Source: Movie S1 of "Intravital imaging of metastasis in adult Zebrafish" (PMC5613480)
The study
The authors inject tumour cells into the common cardinal vein of young adult (6 to 10-week-old) casper zebrafish, which are transparent, and image them in the living, anaesthetised animal with a confocal microscope, without surgery. Fish given zebrafish melanoma cells were irradiated beforehand to suppress immunity.

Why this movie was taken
It is part of the basic description of the imaging method soon after injection. It shows one field of the sub-dermal vasculature 56 min post-injection; the paper's usual imaging region is beside the spine near the tail fin. Green: GFP-labelled ZMEL1 zebrafish melanoma cells. Red: blood vessels, labelled by flk:dsRed2 in the casper background. Single panel. The printed clock runs from 00:00 to 01:58; the caption says it is in seconds, and it is most likely minutes:seconds, so about 2 min over 225 frames (about 0.5 s apart). Scale bar 100 µm.

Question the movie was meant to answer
How do the injected tumour cells behave in the sub-dermal vessels about an hour after injection?

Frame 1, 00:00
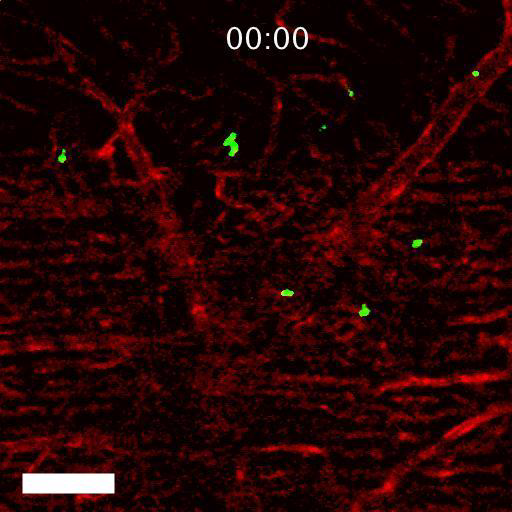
The circulation of a living young adult zebrafish is carrying, or already holding, melanoma cells injected into the common cardinal vein 56 minutes earlier. Endothelial cells express dsRed2 from the promoter of flk, a VEGF receptor gene, so the reporter outlines vessel walls, while plasma and the fish's own blood cells stay unlabelled. The straight wide vessel shows this: two bright walls, about 20 µm apart, flank a darker lumen. A second wide vessel forks at one end, and both fade as they converge. Elsewhere thinner branches feed or drain a dense bed of fine, roughly parallel vessels, probably capillaries running along muscle fibres.

Blood entering such a bed normally passes from wide vessels into capillaries only a few micrometres across. Tumour cells must deform to follow it, so they can lodge by size, by adhesion to endothelium, or both. The movie tests which cells still travel and which have stopped.

At this moment about eight GFP-positive ZMEL1 objects are scattered through the tissue. Most are compact and 8–16 µm long, consistent with single cells; the smallest could be fragments or cells partly out of focus. One larger, bent object, about 27 µm long, may be a small cluster or a cell moulded by a narrow vessel. One small object overlies the wide vessel, possibly in transit, but a single frame cannot separate flowing cells from arrested ones.

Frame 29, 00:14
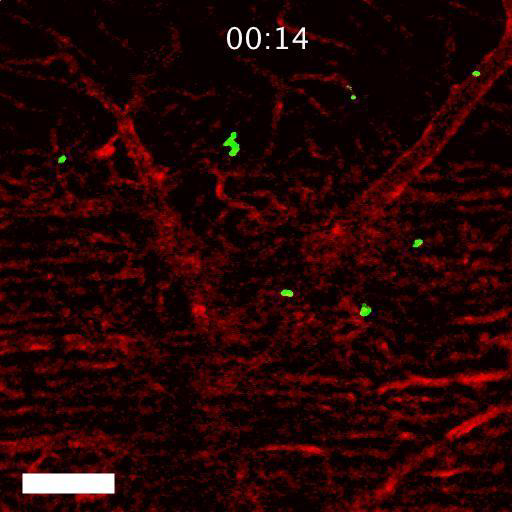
Most of the melanoma cells are arrested: six, including the large bent object, hold their positions for 14 s while the vessel pattern around them stays fixed. The small cell over the wide vessel also stays put, so it is not in transit as I suggested; it lies along one wall and probably adheres there, or sits in a small vessel above or below, because a lumen about 20 µm wide should not trap it by size.

One cell does travel, in jumps and pauses. The faint object in the dark tissue between the thin branch vessel and the wide vessel drifts slowly until about 00:05, then brightens and moves nearly 50 µm in 1.5 s. It halts from about 00:07 to 00:09, reaches the wide vessel at 00:10 in one step of about 85 µm/s, and within a second what appears to be the same cell is almost 100 µm farther along that vessel, at its fading end. Its peak, near 185 µm/s, can only be blood flow. The wide vessel therefore probably collects blood, as a vein would, and carries it toward the other wide vessel.

At the tip of the thin branch vessel, one arrested cell shows a second spot about 10 µm away over the vessel, flickering from the first seconds. It may be a part of the same cell drawn up into the vessel and only partly in focus.

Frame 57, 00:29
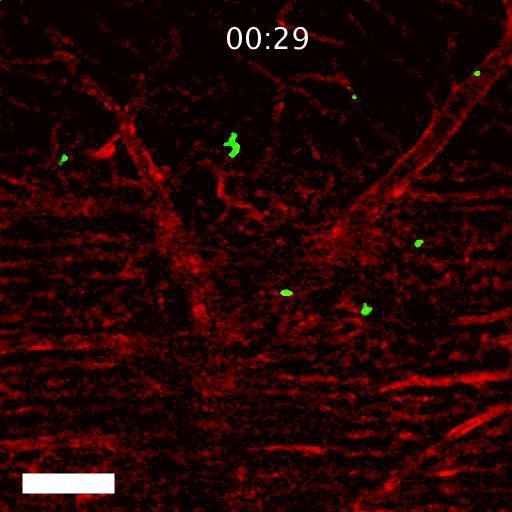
The seven remaining melanoma objects stay arrested for another 15 s, and no further cell is seen to travel. Each holds its place beside the same vessels to within a micrometre or two, no more than the jitter between neighbouring frames. Blood would carry a free cell this far from its position within seconds, so something must be resisting flow: a tight fit in a capillary, adhesion to endothelium, or locally stagnant blood. Unlabelled plasma and blood cells leave these unresolved, and a very fast passing cell could be missed.

The large bent object keeps its outline, as expected of a cell or cluster wedged in a fixed space, with no sign of crawling or breaking up.

At the tip of the thin branch vessel, the second spot keeps flickering on and off, returning as a streak toward the vessel as late as 00:28, while the main spot does not advance. Its repeated return to one place fits a part of this cell, or a neighbour, lying at the edge of focus, and there is no sign that the cell is squeezing along.

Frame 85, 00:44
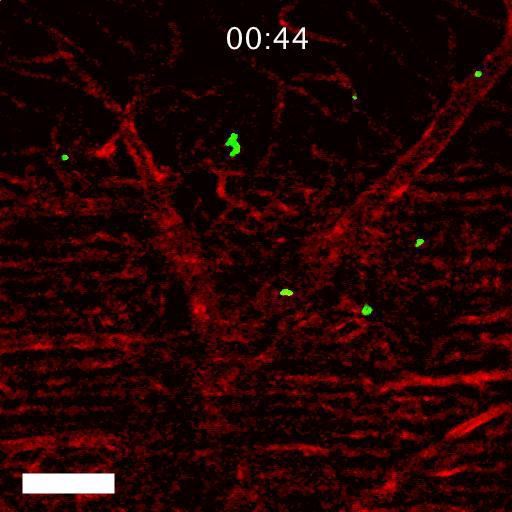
The same seven melanoma objects stay arrested for a further 15 s, so at least six have now held their sites for the full 44 s. Their positions match those at 00:29 to within about 2 µm, and no cell is seen to be released or to arrive and lodge.

Some arrested cells are fading where they sit. The GFP signal of the cell farthest from the wide vessel has fallen steadily to about 40% of its starting value, and its outline has shrunk and rounded; the one at the tip of the thin branch vessel has fallen as much. The bent object and the cell in the middle of the capillary bed have barely changed, so bleaching alone does not explain it. The tissue is probably shifting slowly in depth, leaving some cells behind the focal plane, though real shrinkage is not excluded.

The cell in the middle of the bed offers a clue to mechanism: it keeps an elongated shape, about 15 by 7 µm, with its long axis parallel to the nearby fine vessels, and faint endothelial signal runs on from one end along the same axis. That fits a cell moulded inside a narrow capillary. The cell over the wide vessel remains close to one wall, where adhesion is a likelier hold than size. Arrest here may therefore have more than one cause, but lasting attachment or exit from vessels cannot be judged over seconds.

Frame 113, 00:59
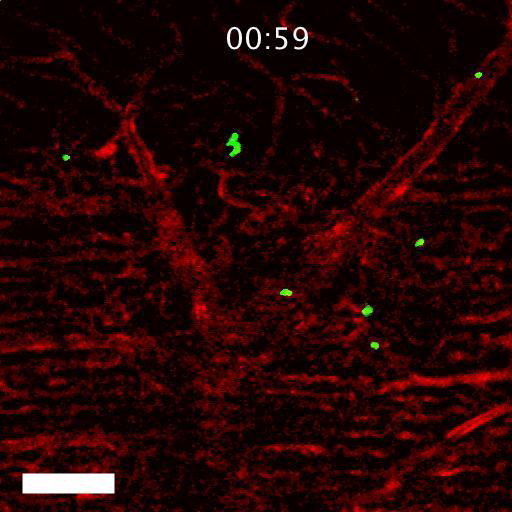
A travelling melanoma cell enters this capillary bed and stops, the first arrival seen here. A ZMEL1 cell absent at 00:50 appears at 00:51 near a strongly labelled fine vessel. It covers about 110 µm in roughly 1.5 s, first alongside that vessel and then bending away toward the arrested cell at the small vessel junction. It reaches about 100 µm/s, then brakes from that speed to a halt within about a second, about 40 µm from the junction cell. Crawling cells move micrometres per minute, so blood must have carried it. This bed is therefore still perfused, which makes stagnant blood a weaker explanation for arrest nearby.

The cell then holds its new site for 6 s. So abrupt a stop suggests a narrowing or a branch, but adhesion or a brief pause is possible; the early traveller also paused before moving on.

Six earlier cells remain arrested. The small object at the tip of the thin branch vessel dims almost to nothing without moving, probably slipping out of focus.

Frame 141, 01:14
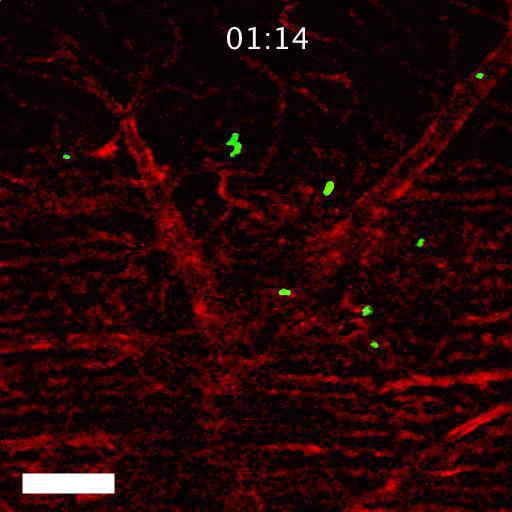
Blood keeps delivering melanoma cells to this field while the earlier ones stay lodged. At 01:06 a ZMEL1 cell appears over the short, strongly labelled side branch beside the forked vessel. It stays in view for about 4 s, creeping 15 µm off the end of that branch at roughly 3–4 µm/s, and by the end of 01:11 it is gone. That is far slower than flow yet far faster than crawling, as expected of a cell pushed by blood through a tight passage or rolling along a wall; it then slipped free or left focus.

A brighter cell next crosses between the two wide vessels. It first shows at 01:12 beside the forked vessel, and the following sightings fall on an arc past the angular fine vessel to a place near the lower part of the straight wide vessel at 01:14, where it is elongated, about 18 by 10 µm. If these are one cell, it travelled at about 100 µm/s, dimming midway as if the vessel dipped out of focus.

The cell that arrived at 00:53 has now held for 21 s, which favours real arrest over a brief pause. The six older cells have held for 74 s. The dim object at the thin branch vessel only flickers faintly at the same site, supporting loss of focus rather than departure.

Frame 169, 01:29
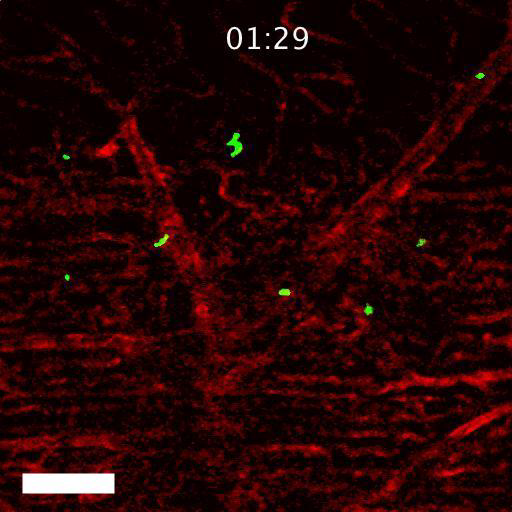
Blood is carrying melanoma cells through this field with stops and starts. The elongated cell near the straight wide vessel doubles back, slowing to about 6 µm/s between 01:16 and 01:19 as it turns, then speeds up to about 60 µm/s and is last seen at 01:20 against the forked vessel's trunk. It may have squeezed past a narrowing on the way; its hairpin route ends at the forked vessel, which hints that this vessel collects blood.

The cell that lodged at 00:53 shrinks from about 01:17, slips about 5 µm by 01:18 and is then gone, so I read it too firmly as lasting arrest. It probably came free after some 26 s. A small cell beside the junction cell at 01:20, gone by 01:21, may be the same one moving on.

Two more cells enter at 01:23–01:24 along the fine vessels. The faster starts stretched to about 20 µm, reaches nearly 80 µm/s, slows and is lost at about 01:26. The slower creeps, runs at 20–25 µm/s, and stops in the bed by 01:29. A bent cell about 20 µm long, possibly the faster one back in focus, appears beside the forked vessel at 01:28 and lies at its edge at 01:29, perhaps stretched while entering. The six original cells have held for 89 s.

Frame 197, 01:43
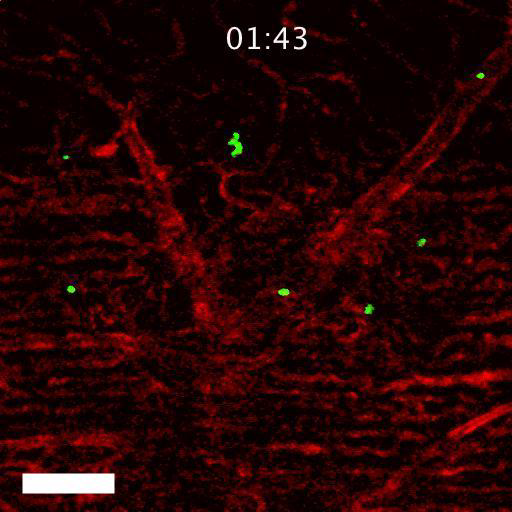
The bent melanoma cell is carried away from the fork toward where the forked vessel's trunk fades from view, which strengthens the idea that this vessel collects blood from the fine vessels. The cell crosses to the trunk's far side by 01:31, about 44 µm in 2 s, then moves along that margin at about 12 µm/s until 01:33. It then speeds up over the lower trunk, reaching about 55 µm/s, passes the trunk's visible end at 01:35, and is gone by 01:36. Its length swings between roughly 11 and 23 µm and it sometimes looks two-lobed, so it is flexing or tumbling, or may be a pair of cells. Slow progress along the margin suggests drag at the wall or a side channel before it met faster flow.

The slower of the two cells that entered at 01:23–01:24, resting in the capillary bed beside this vessel at 01:29, shifts about 9 µm by 01:31, then barely moves through 01:43. Its last shift cuts across the parallel capillaries, so it probably entered a cross-connection and stuck, though earlier pauses ended in release. A small cell flashes up at the lower end of the straight wide vessel for a single frame at 01:42, as a fast passing cell would. The six original cells have held for 103 s.

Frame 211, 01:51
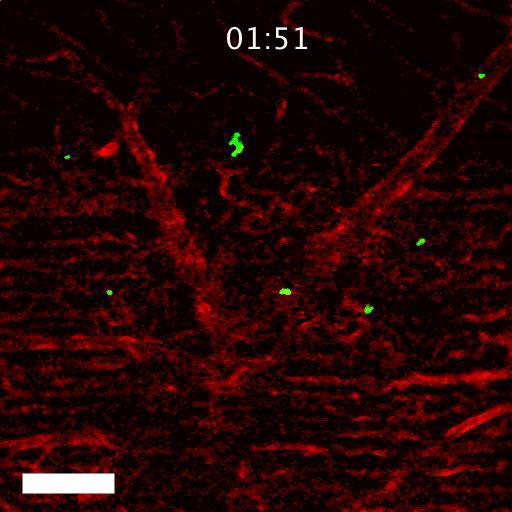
The melanoma cell that had paused in the capillary bed beside the forked vessel comes free, so this was a temporary hold, as I had cautioned. It stays within about 2 µm until 01:46, edges forward about 5 µm by 01:47, then travels on in uneven steps, covering about 40 µm by 01:51. It now runs along the axis of the fine vessels toward the forked vessel, after its earlier path across them, so it has probably turned from a cross-connection into a parallel capillary. That direction again fits drainage into the forked vessel, though it has not reached it.

Its 5–13 µm/s is far above crawling speed yet slow for free capillary blood, which suggests blood pressure pushing a tight-fitting cell against wall friction. It lengthens as it sets off, then looks smaller and rounder, through deformation or sinking from focus.

The six original cells have held for 111 s, so the same bed both retains and releases tumour cells.

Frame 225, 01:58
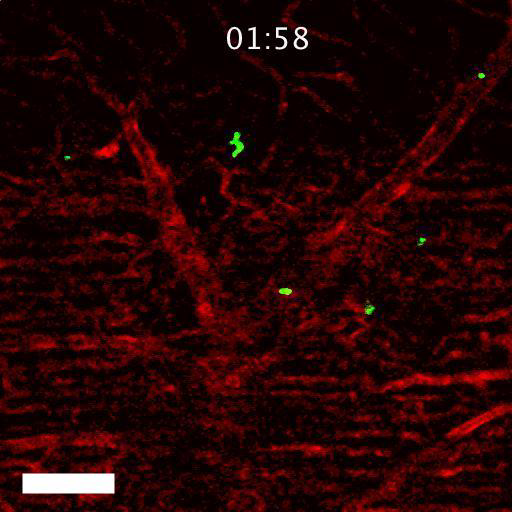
Blood carries the released melanoma cell out of the capillary bed, speeding it up on the way. It creeps about 5 µm by 01:52, then turns off the capillary axis and accelerates from about 15 to nearly 90 µm/s, passing over a thicker vessel that runs toward the point where the two wide vessels converge. At 01:55 it is a small spot close to that point, about 140 µm from where it set off four seconds earlier, and then it is gone. The steady run of positions makes this one cell, as expected if it left a tight capillary for a wider channel and then sank from focus. Cells from both sides of the field have now headed toward the same convergence, which fits venous drainage.

Another tiny ZMEL1 object, perhaps a fragment, lies against the arrested junction cell at 01:55. A similar spot lies about 40 µm nearer the straight wide vessel half a second later, slows, and vanishes by 01:57, so flow persists close to an arrested cell.

The six original cells have held for 118 s, although the one farthest from the wide vessel now shows only about a fifth of its starting signal. About an hour after injection, most visible cells are lodged while others travel and pause; whether any will exit the vessels is beyond this movie.

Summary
Blood carries the injected ZMEL1 melanoma cells through endothelial tubes outlined by flk:dsRed2. Some cells stay lodged while others are swept past. Six GFP-positive objects, one a larger bent cell or cluster, remain at their sites from 00:00 to 01:58. Five shift 4–6 µm one way, as does most of the vessel pattern, which is tissue or stage drift; the mid-bed cell is treated below. Several arrested objects also fade in place: the one farthest from the straight wide vessel to about a fifth, two others to about half, and a seventh, at the thin branch vessel, almost entirely by about 01:00. The bent and mid-bed cells lose only about 10%, so a slow depth change is likelier than bleaching.

Around them cells travel in steps. One comes free at about 00:05 and is swept down the straight wide vessel by 00:11. Another arrives at 00:53, stays some 26 s, then disappears. One creeps for 4 s from 01:06; another loops between the two wide vessels from 01:12 to 01:20. From 01:28 to 01:35 a bent cell passes along the forked vessel; a second pauses nearby, then leaves between 01:46 and 01:55. Speeds range from about 3 to 185 µm/s, far above crawling, so blood moves them. Tight fit, wall adhesion or both probably cause the stops, as reviewed for tumour cells in capillaries (PMC10196185), but neither is shown directly.

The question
About an hour after injection, most cells visible at any moment are arrested, while a minority travel, pause and move on. Persistent arrest is clear: the same six objects appear at 00:00, 00:29, 01:14, 01:43 and 01:58. Temporary holding is well supported by the cell below the junction at 01:14 (gone by 01:43) and the one beside the forked vessel at 01:43 (gone by 01:58). The longer tracks join positions about half a second apart; links across the largest jumps are less certain, and cells crossing faster show in one frame or are missed. Flow direction is partly answered: cells move down both wide vessels, and out of the bed, toward their convergence, as in venous drainage. The cause of arrest, survival and exit from vessels remain unanswered by two minutes of one field.

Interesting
1. The mid-bed cell may be creeping. It shifts 2–3 µm along the fine vessels while surrounding tissue drifts about 4 µm the opposite way. The capillary adjoining it drifts only about 1 µm, so true movement may be just 3 µm in two minutes. Confidence is low. Test with drift-corrected z-stacks and an actin reporter.

2. Cells still pass an hour after injection, and more sightings fall in the second half. They may be recirculating or newly released upstream. The increase could be chance. In the authors' companion movie at 140 min, a different-looking field, all the clear cells hold still for two minutes and none is seen to travel, which fits traffic dying away but is one field. Test with one field followed throughout and photoconverted cells tracked after release.

3. Tiny GFP-positive objects appear, one against the junction cell at 01:55. They could be fragments, as reported for tumour cells reaching mouse lung (PMC10067787), or whole cells out of focus. Confidence is low. Test with nuclear and membrane labels and a viability marker.

